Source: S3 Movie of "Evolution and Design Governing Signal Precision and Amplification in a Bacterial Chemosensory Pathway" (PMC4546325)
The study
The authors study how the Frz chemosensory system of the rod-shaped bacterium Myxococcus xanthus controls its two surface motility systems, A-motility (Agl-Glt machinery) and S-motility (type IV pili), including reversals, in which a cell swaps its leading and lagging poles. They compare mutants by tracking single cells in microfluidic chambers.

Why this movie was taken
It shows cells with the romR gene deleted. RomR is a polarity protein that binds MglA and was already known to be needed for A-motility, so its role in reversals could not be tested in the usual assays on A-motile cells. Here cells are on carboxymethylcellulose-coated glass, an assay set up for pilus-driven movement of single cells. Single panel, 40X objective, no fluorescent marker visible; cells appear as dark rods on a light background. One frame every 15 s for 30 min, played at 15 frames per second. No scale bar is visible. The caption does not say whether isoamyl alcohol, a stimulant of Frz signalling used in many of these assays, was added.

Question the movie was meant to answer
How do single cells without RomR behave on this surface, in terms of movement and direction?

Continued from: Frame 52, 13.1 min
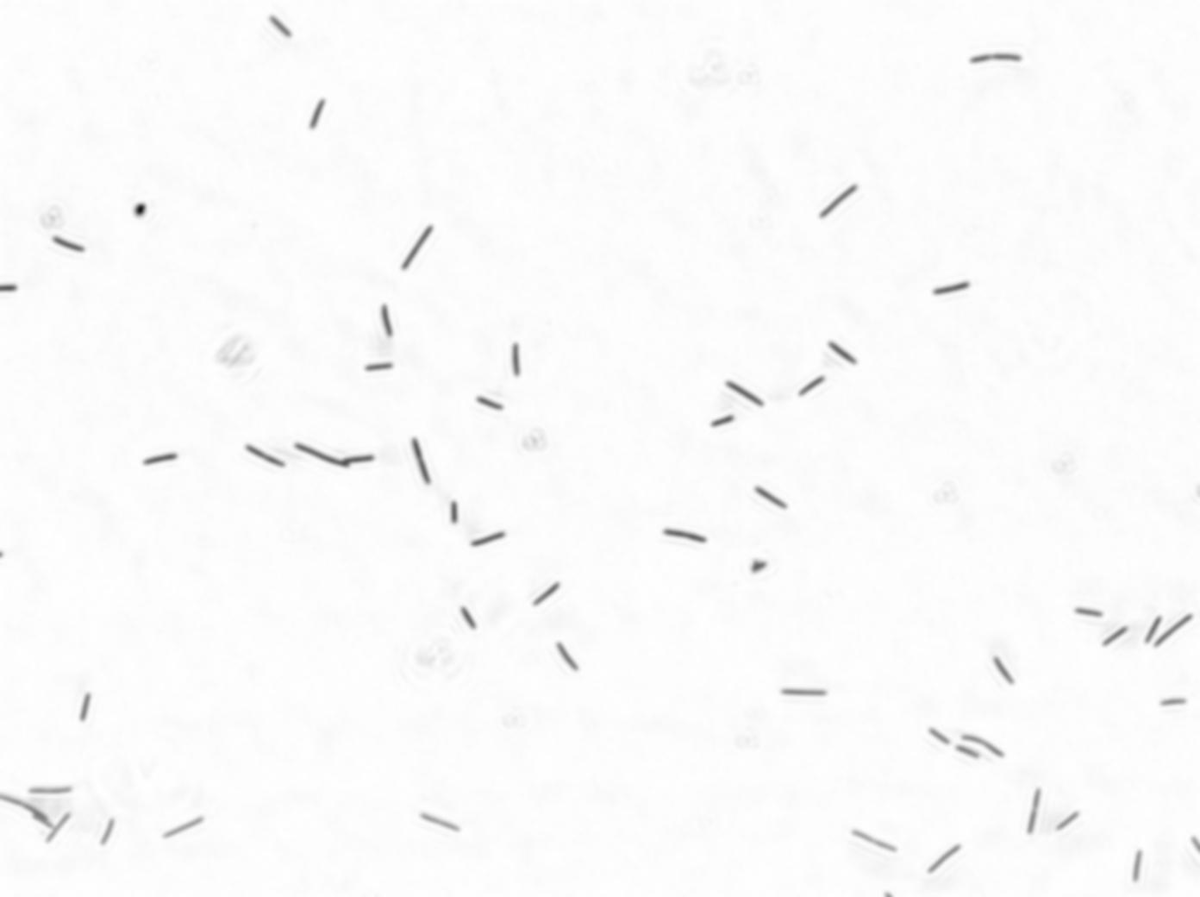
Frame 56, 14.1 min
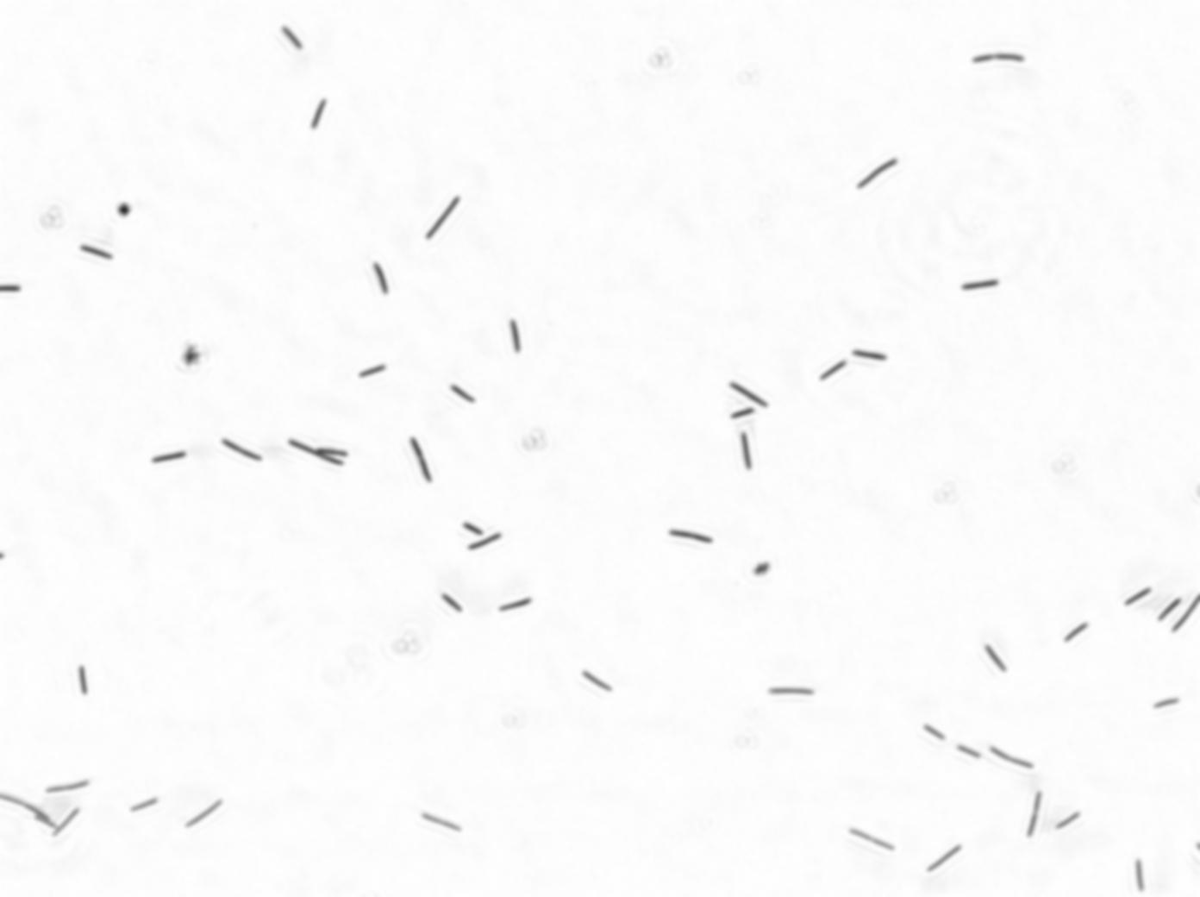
Cells without RomR go on moving with one end ahead, and several now steer into contact with neighbours. In the central row, the rear short cell slides about one body length along the nearly stationary cell in front, mostly between 13.3 and 13.8 min, then stalls overlapping it. The row's front cell rocks flat and back while still creeping ahead, consistent with pili pulling in turn on either side of its pole.

Below the row, a short cell swings gradually through about 60° until it lies against a neighbour, where it nearly stops. Farther along, another advances about one and a half lengths toward a pair and turns most sharply in the last 15 s. Pili catching polysaccharide on neighbours could draw these cells in, but chance meetings remain possible.

Other cells travel about one length in differing directions. No traveller clearly backs out along its path; the small shifts of slow cells are too slight to count as reversals.

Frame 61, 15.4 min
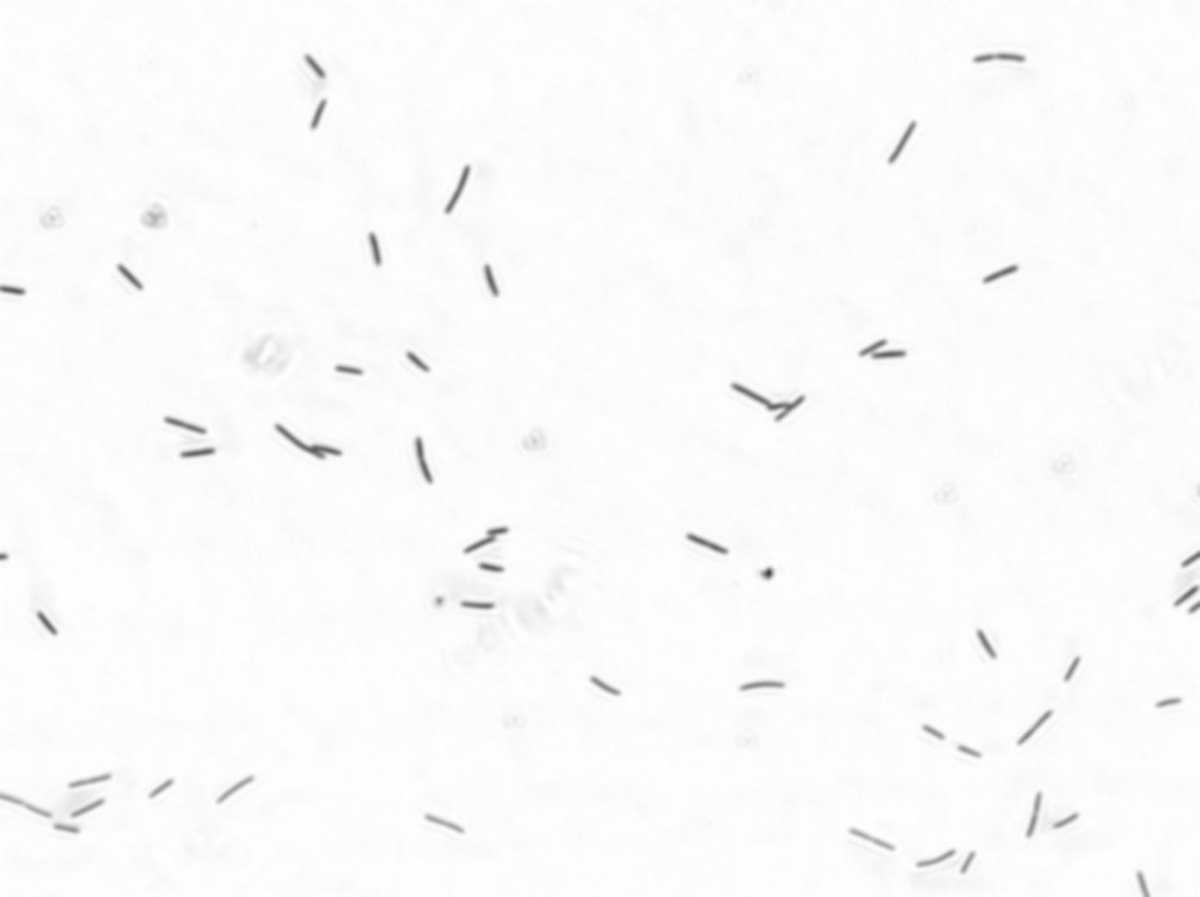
Two cells without RomR pass each other without either switching poles. The front cell of the central row keeps advancing, by about 1.2 body lengths, and slides past the isolated cell that had lain ahead of the row. That cell had been creeping toward the row, and now moves about 0.7 length the other way with little change of axis, fastest in the last 15 s. Their exchange of places could be mistaken for one cell backing out, but each goes on in its own direction. Their opposite courses mean flow cannot carry both.

Steering still dominates. The curved cell of the lower file bends, then swings round by roughly 70° with its front end leading, leaving the two short cells nearly still, which suggests its flexible body follows a pole pulled aside by pili. Above the row, another traveller advances about one and two-thirds lengths in fairly even steps, almost without turning. In the right half, two short cells gather at one end of a nearly stationary longer cell, perhaps held by surface polysaccharide, though chance contact is possible.

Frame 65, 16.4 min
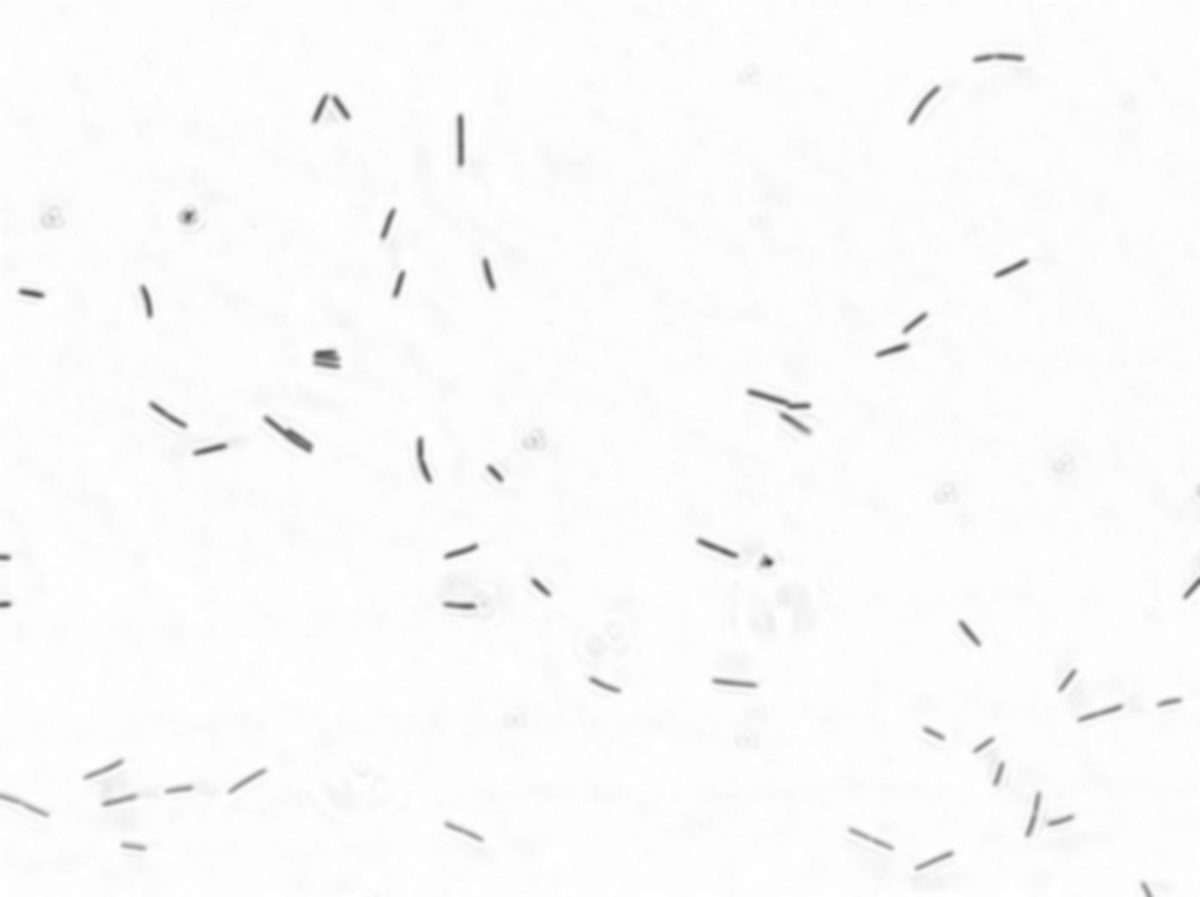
Unattached cells settle onto the surface. Close to a short, nearly still cell of the central group, a blurred suspended object comes into focus by 16.2 min and, by 16.4 min, resolves as two short rods lying alongside it. Some of the "particles" seen drifting earlier may therefore have been floating cells, and this new contact comes from landing rather than motility.

Attached cells still move by steering. A nearby short cell advances about two and a half to three body lengths while its axis swings smoothly through roughly 65°, with the same end ahead. The lower file disperses: one short cell turns through more than a right angle as it leaves, while the other departs the opposite way, so flow cannot explain both. In the right half, a long cell bends as it moves about one length, mostly in the last 15 s, as expected if its flexible body follows a pole pulled by pili.

No traveller clearly backs out along its path. The two row cells that passed each other continue apart, each in the direction it already had.

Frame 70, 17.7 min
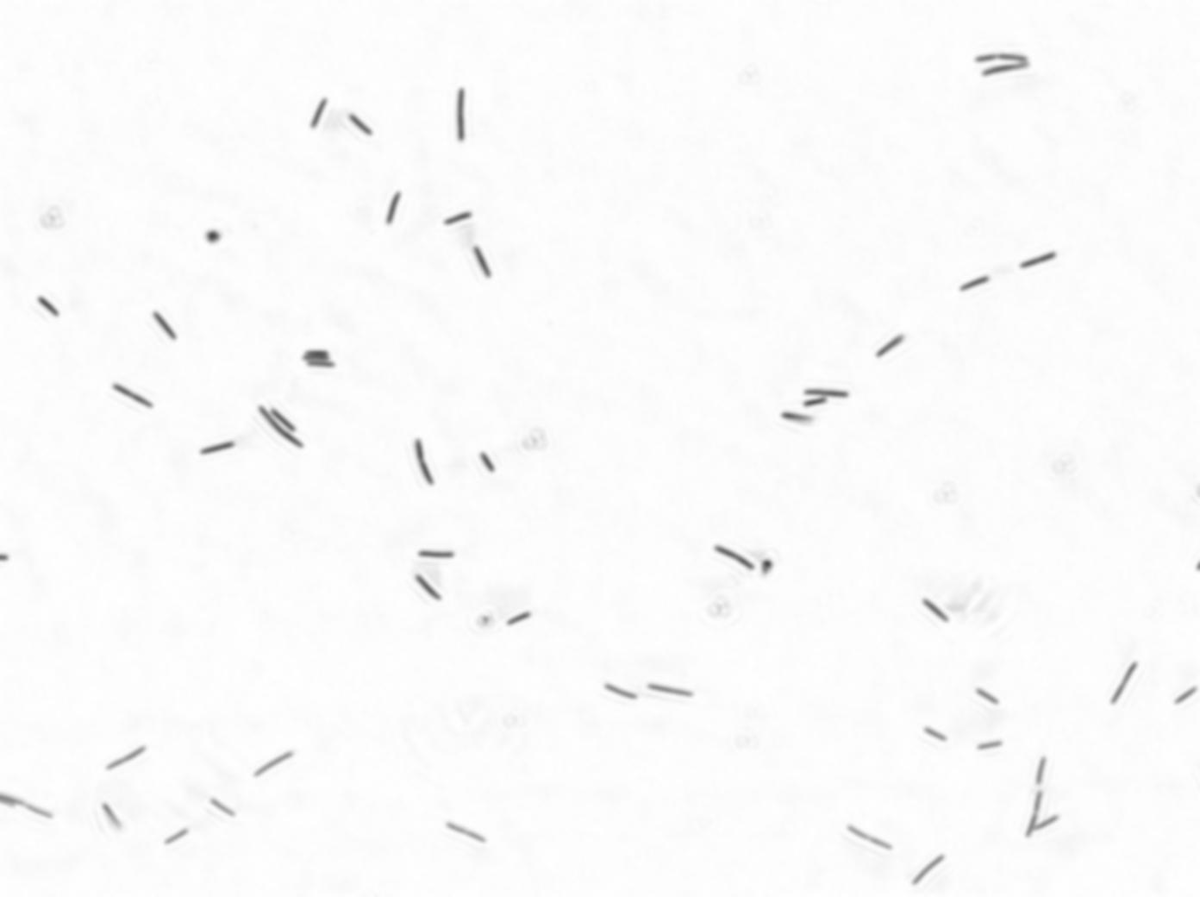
Cells without RomR still move mainly by steering, and no traveller clearly backs out along its path. In the central group, one short cell advances about three body lengths, bending gradually toward a neighbour's tip. Below it, another swings through roughly 110° in small steps while moving about one and a half lengths, with the same end apparently ahead. That pace fits repeated off-axis pilus retractions better than one sudden release.

Contacts form and change at the same time. In the right half, a curved cell travels about two lengths, straightens and stops alongside another by 17.2 min. In the trio, the long cell slides ahead of its neighbours, while in the central pair the short cell slips along its longer partner. The clump formed by landing stays together with little net travel, so surface adhesion alone does not ensure motility. Nearby single cells move in opposing directions, again arguing against flow.

In the lower right, a short cell that had lain still for minutes swings and shifts by more than half a length as another runs close past it, so contact may have tugged it or prompted it to move.

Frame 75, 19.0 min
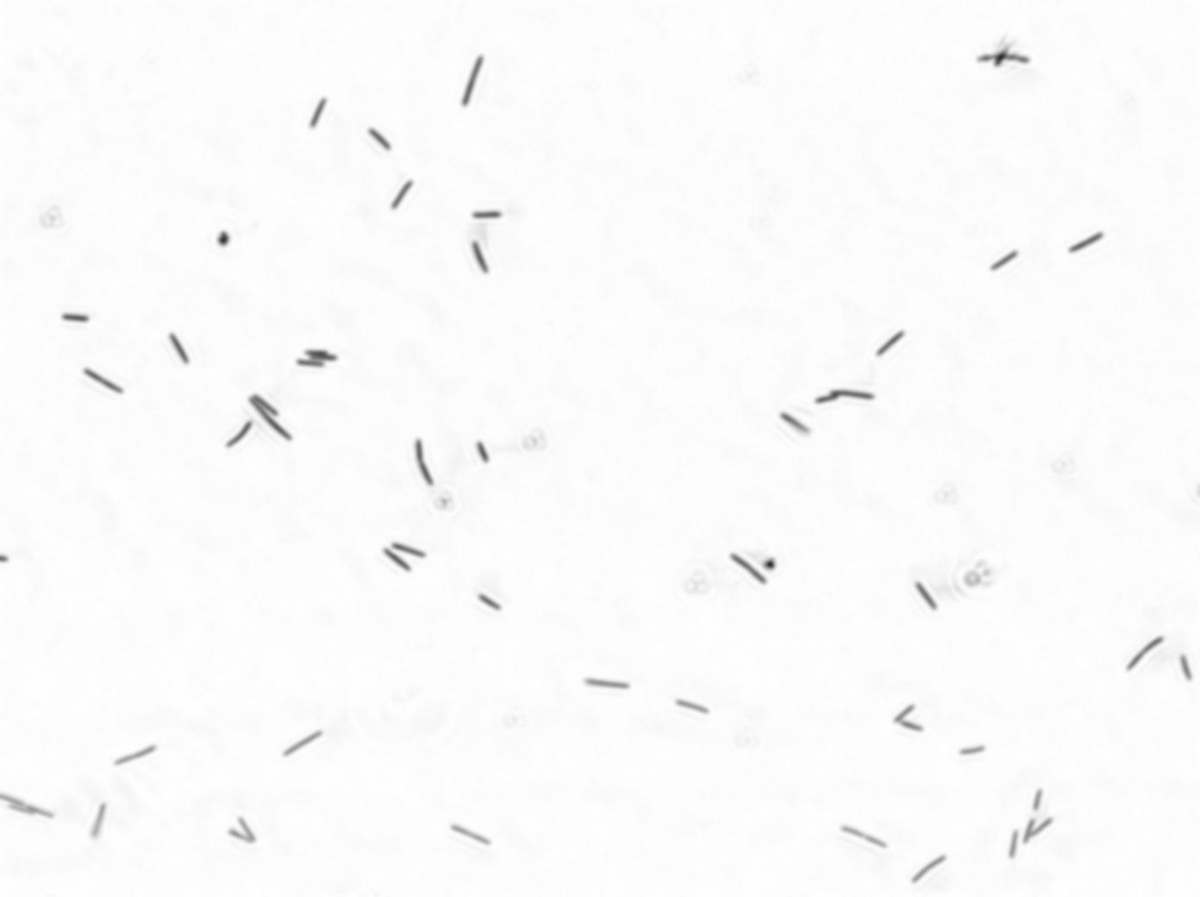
Cells without RomR can meet, overlap and continue on their own courses, so contact neither makes them switch poles nor reliably holds them. Below the central group, a short and a long cell approach, lie side by side at 18.2 min, then move apart in opposite directions, travelling about two and one and a half lengths respectively. Flow cannot explain this passing; each probably keeps its pili active at the same pole.

Other contacts last longer. In the right half, one short cell travels nearly three lengths while its axis swings through roughly 50° or more, ending in a V with a neighbour. In the central pair, the short partner slides to the tip of the long one as a third cell curves toward them. The clump formed by landing now staggers slightly, perhaps because its members are starting to pull separately.

In the isolated upper group, one cell ends up crossing its partners, possibly with one end off the surface. In the lower right, the short cell just disturbed by a passing neighbour slides back about one body length, its axis changing by no more than about 25°. It may have switched poles, or simply recoiled after being tugged. Steering still accounts for most changes of direction.

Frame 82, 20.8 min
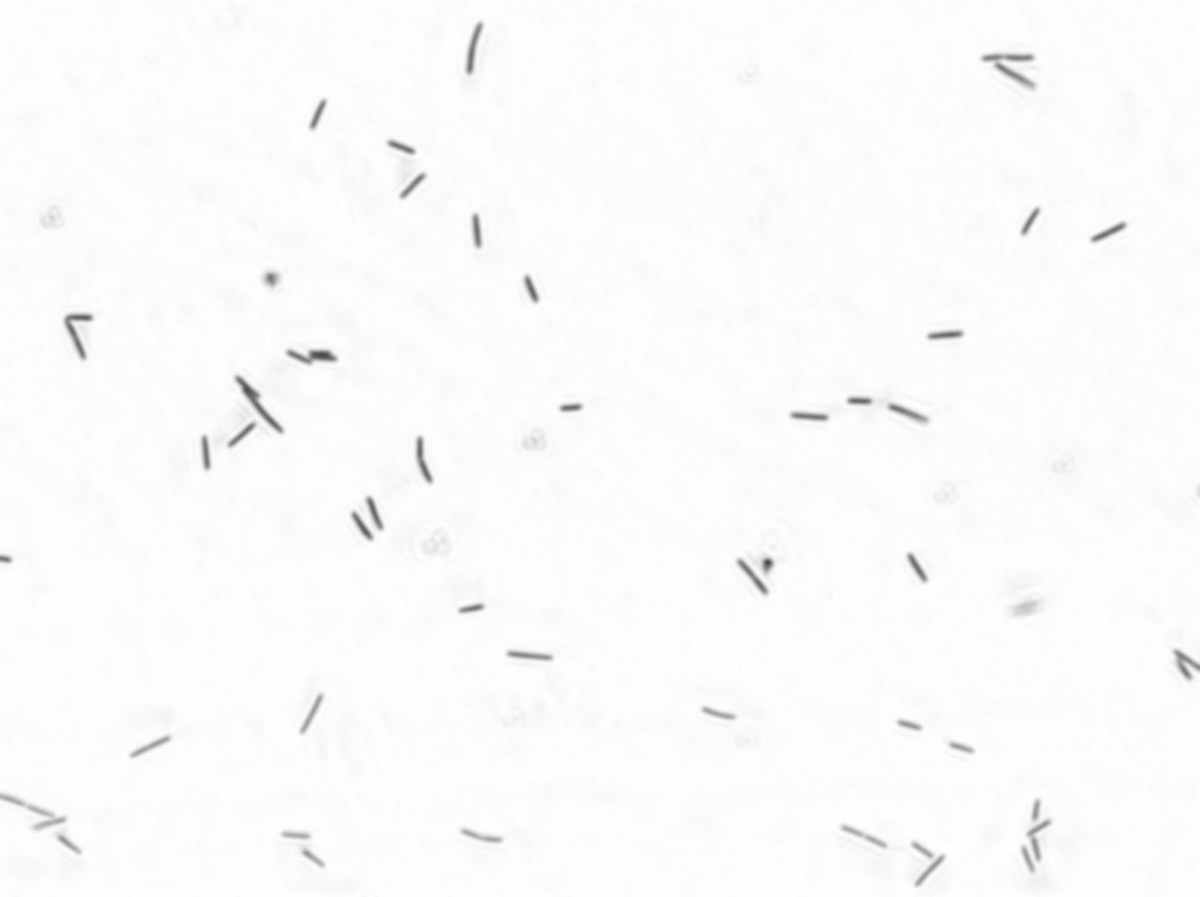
Cells without RomR can steer through long arcs while keeping the same pole in front. One partner of the V in the right half breaks away and covers about six or seven body lengths, turning through well over a right angle before halting beside a longer cell. It never backs out along its path, so its heading changes by pole-first turning, probably from off-axis pilus retractions.

A short cell beside the central group swings through about 110°, speeding up once its axis lines up with its travel. Another runs about three lengths while tilting alternately to each side, again consistent with pili pulling in turn. A touching pair instead rotates and shifts together, perhaps linked by surface polysaccharide, while two cells above pass in opposite directions, which flow cannot explain.

In the isolated upper group, the crossing cell lies flat by 19.2 min, supporting the earlier guess that one end was raised. No clear reversal occurs.

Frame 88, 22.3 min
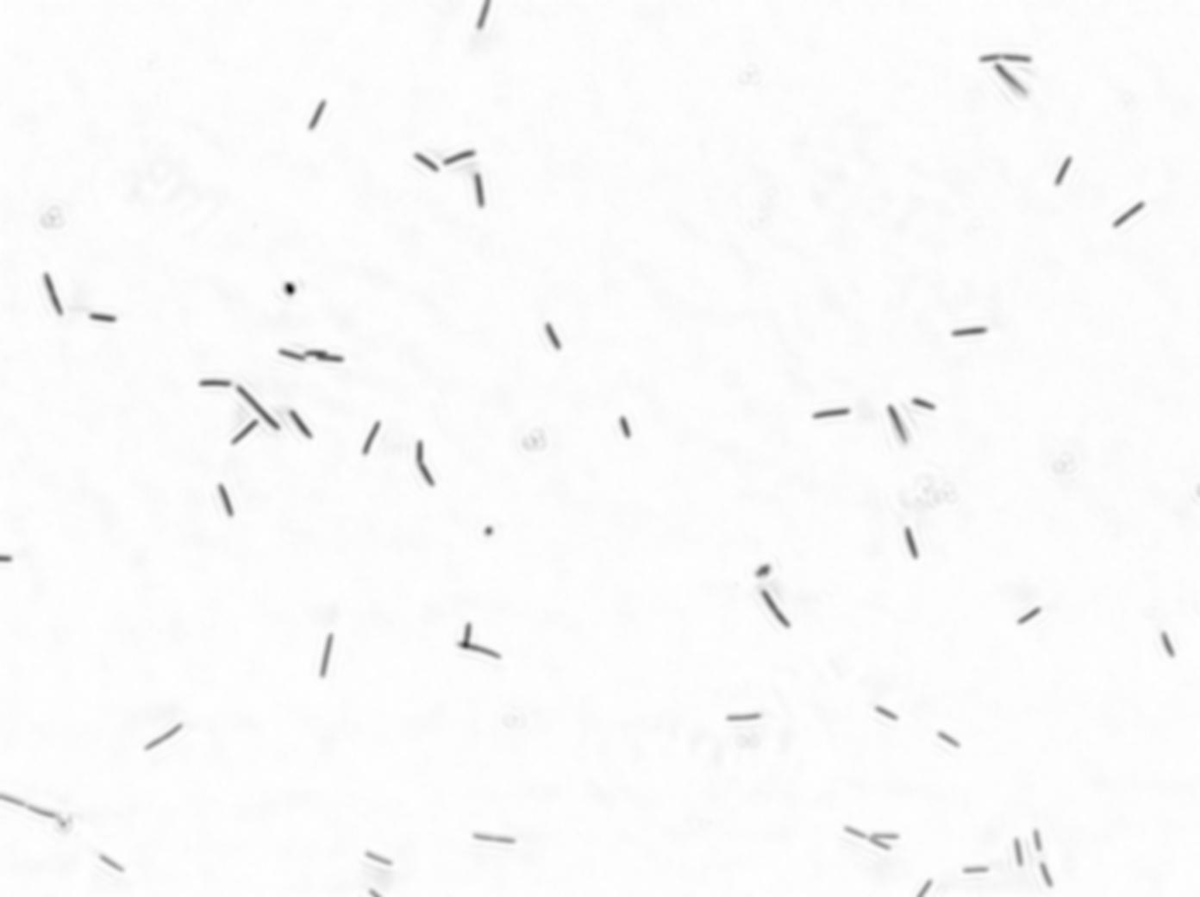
Cells without RomR keep the same pole ahead even as contacts form and break. The pair below the central group climbs side by side until about 21.5 min, then splits: one cell runs on to the long cell, about three body lengths in all, while the other tilts away and slows after about two. Pili probably pull each cell independently, so the neighbour does not set its course. In the left-hand V, the two cells cross, then separate as the long one slides out past the short one.

New contacts form too: in the upper group, one cell swings past its partner's tip while a third approaches, and a short cell below turns steeply until it meets a longer cell.

In the right half, a cell pivots abruptly by about 50° between 21.5 and 21.8 min as another passes. Blur beside it suggests one end lifted, so partial detachment may explain this better than pilus steering.

Another floating cell has settled, and lies nearly still. No traveller clearly reverses.

